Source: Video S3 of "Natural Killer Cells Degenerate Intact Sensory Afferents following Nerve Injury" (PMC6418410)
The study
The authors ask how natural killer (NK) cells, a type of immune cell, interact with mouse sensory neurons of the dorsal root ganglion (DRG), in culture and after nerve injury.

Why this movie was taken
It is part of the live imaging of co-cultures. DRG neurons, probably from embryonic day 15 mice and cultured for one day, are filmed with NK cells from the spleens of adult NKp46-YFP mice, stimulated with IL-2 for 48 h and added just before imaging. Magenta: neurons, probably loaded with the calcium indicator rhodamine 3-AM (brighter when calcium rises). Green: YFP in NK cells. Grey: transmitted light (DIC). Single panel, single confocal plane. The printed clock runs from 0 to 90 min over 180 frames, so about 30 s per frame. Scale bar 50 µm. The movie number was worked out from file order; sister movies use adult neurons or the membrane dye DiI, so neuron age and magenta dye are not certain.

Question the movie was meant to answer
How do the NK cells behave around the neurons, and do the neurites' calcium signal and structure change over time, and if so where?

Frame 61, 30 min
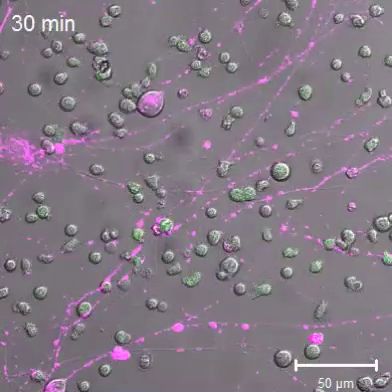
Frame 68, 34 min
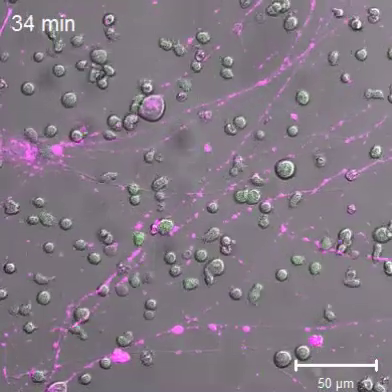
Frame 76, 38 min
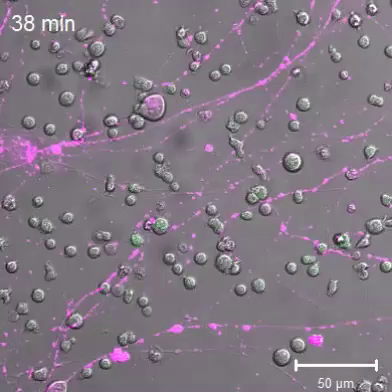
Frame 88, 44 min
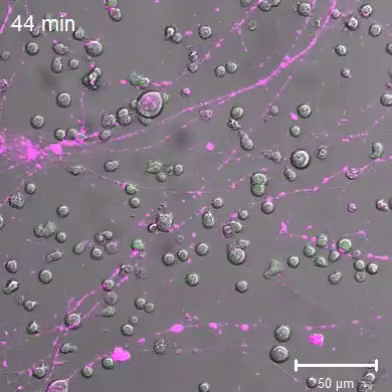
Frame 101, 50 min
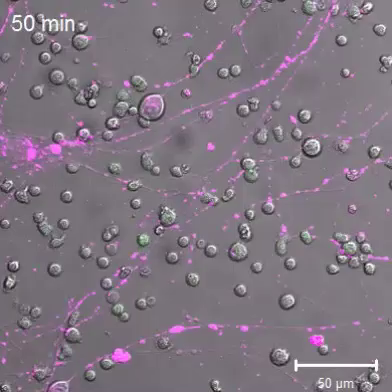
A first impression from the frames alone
A neurite brightens under NK cells, breaks, and keeps a blunt bright stump for an hour without retracting. Seen: the neurite is brightest at about 27-28 min under a refractile NK pair. A gap opens by 30-31 min. The far end stays blunt, lit and almost fixed to 90 min, and no bridge appears when focus improves across the field at 74-80 min. Known: calcium entry can activate calpain and cut an axon. Inference: this is the best candidate for local NK-driven severing. The unusual part is that the far stump neither retracts nor crumbles for an hour, which suggests a resealed, adherent end or dye trapped in it. Pulling by NK cells could also part a thin process.

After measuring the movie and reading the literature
One severed neurite leaves a lasting stump
In one film, one thin embryonic sensory neurite crowded by natural killer cells is broken by about 54 minutes, and its far end stays lit and in place to the end of the film, which is within the hours that cut sensory axons are already known to stay whole.

What cannot be tested comes first. There is no membrane label, z-stack, neuron-only movie or perforin/NKG2D block for this event, and it is one neurite in one movie. The cause of the break is therefore inference.

What is seen is a real late gap. Dye in this single plane is unreliable: at 17-25 min it fell nearly to background in the same stretch, yet DIC showed a line and the dye returned at f51. At f112-140, however, neither dye nor DIC line crosses the gap, while the stump beside it is sharp. I accept a structural break by about 54 min.

Its start is less certain. Dye across the gap drops at f60-62, as the first reader said, but the far piece also dims at f62-64 and returns at f66, as if moved out of plane. The near piece still reaches a small round body until about f104 and disappears from there at f105-109. Parting or thinning near 30 min, then removal near 53 min, fits best.

Was it local calcium-driven cutting? A peak does occur at the contact at f56-59, just before the first gap. I had suspected refractile-cell optics, but across the movie such cells add no magenta: 0 of 71 blob-frames off neurites, 1 of 92 on them. So the peak is probably real. Against a simple cause, the whole visible length had lit up from f51, an earlier episode at f18-30 did not end in a break, and refractile cells do not generally go with brightening. Bending and displacement of the near piece suggest a share for traction, as in mmc2, but I did not measure forces. Both may contribute.

The far tip keeps its place to about 0.6 um in most frames f67-152, with short extensions at f80-90 and after f156. It becomes more beaded than at f76-85, though no more than at f52-75. Persistence is at least 36 min from the secure break, or an hour if cut at 31 min. Cultured DRG axons fragment about 4-6 h after injury, so no special resealing is needed. Fate does vary: no such stump was seen in 3 other movies, and in mmc2 the parted neurite dispersed within 40-80 min; other lesioned axons change within 30 min. The stump's soma is off-frame.

The source paper already reports NK contact, calcium events and fragmentation with this movie, and contact dependence in Fig S1C. I found no mention of the stump in what I read. One case of a reported effect followed by a known lag: scored low.

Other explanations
1) Local calcium rise leading to cutting under the NK pair. For: a local peak at f56-59 just before the first gap, not explained by refractile optics, and the paper links NK contact, Ca2+ events and fragmentation. Against: the whole length was lit from f51; the f18-30 episode led to no break; 1 of 92 refractile on-neurite blob-frames show such an excess. As the sole cause 0.3; untested.
2) Plane or display artefact with an intact process. For: signal vanished and came back in f34-51, and both sides dimmed at f62-64. Against: no DIC line at f112-140 beside a sharp stump, and other neurites were steady. 0.15 for the late gap, 0.5 for the gap at 31 min.
3) Resealed end or trapped dye as a needed special explanation. For: steady brightness, and the mmc2 neurite did disperse within 40-80 min, so persistence is not universal. Against: an hour lies within the known lag. 0.15; untested.
4) The far piece may be soma-connected, when persistence would be still less surprising. Its soma is off-frame, so this cannot be told.

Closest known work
Nearest: PMC8612704 (opened, passages): cultured mouse DRG axons cut mechanically fragment about 4-6 h after injury; calcium influx comes hours after. Same: a severed DRG axon stays whole early. Differs: no NK cells, axons severed after 7 days. Left as new: only that one NK-crowded neurite gives such a stump.
PMC6418410 (source; passages, Fig 1 and Fig S1 opened): same system; NK contact, Ca2+ events, fragmentation; no stump followed.
PMC8973397 (opened, passages): blade-cut embryonic DRG axons, raised Ca2+ at 3 h, degeneration scored at 6 h.
PMC3780720 (opened, passages): zebrafish lateral-line axons, lag about 3 h; mentions acute degeneration at both cut ends.
PMC5109185 (opened, passages): calpain activity from 5 min after optic nerve crush and axon bulbs by 30 min in cortical neurons; speaks against a quiet stump in every case.
PMC12853809 (search listing only): NKG2D ligands on injured sensory neurons.

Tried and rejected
Refractile-cell optics as the source of the f56-59 peak: tested and not supported (0 of 71 off-neurite, 1 of 92 on-neurite blob-frames). Magenta alone as a break detector: rejected, since the same stretch recovered at f51 and 272 of 593 box losses recovered later (includes debris and passing cells, so rough). Global focus or bleaching at f51 and f60-62: not supported, other neurites steady. Frame jumps of 1-2 px at f54 and f62: too small to make the gap. Per-frame DIC contrast in the gap: unusable when cells or the round body filled it, so I used median images. Steady beading of the stump: not supported.

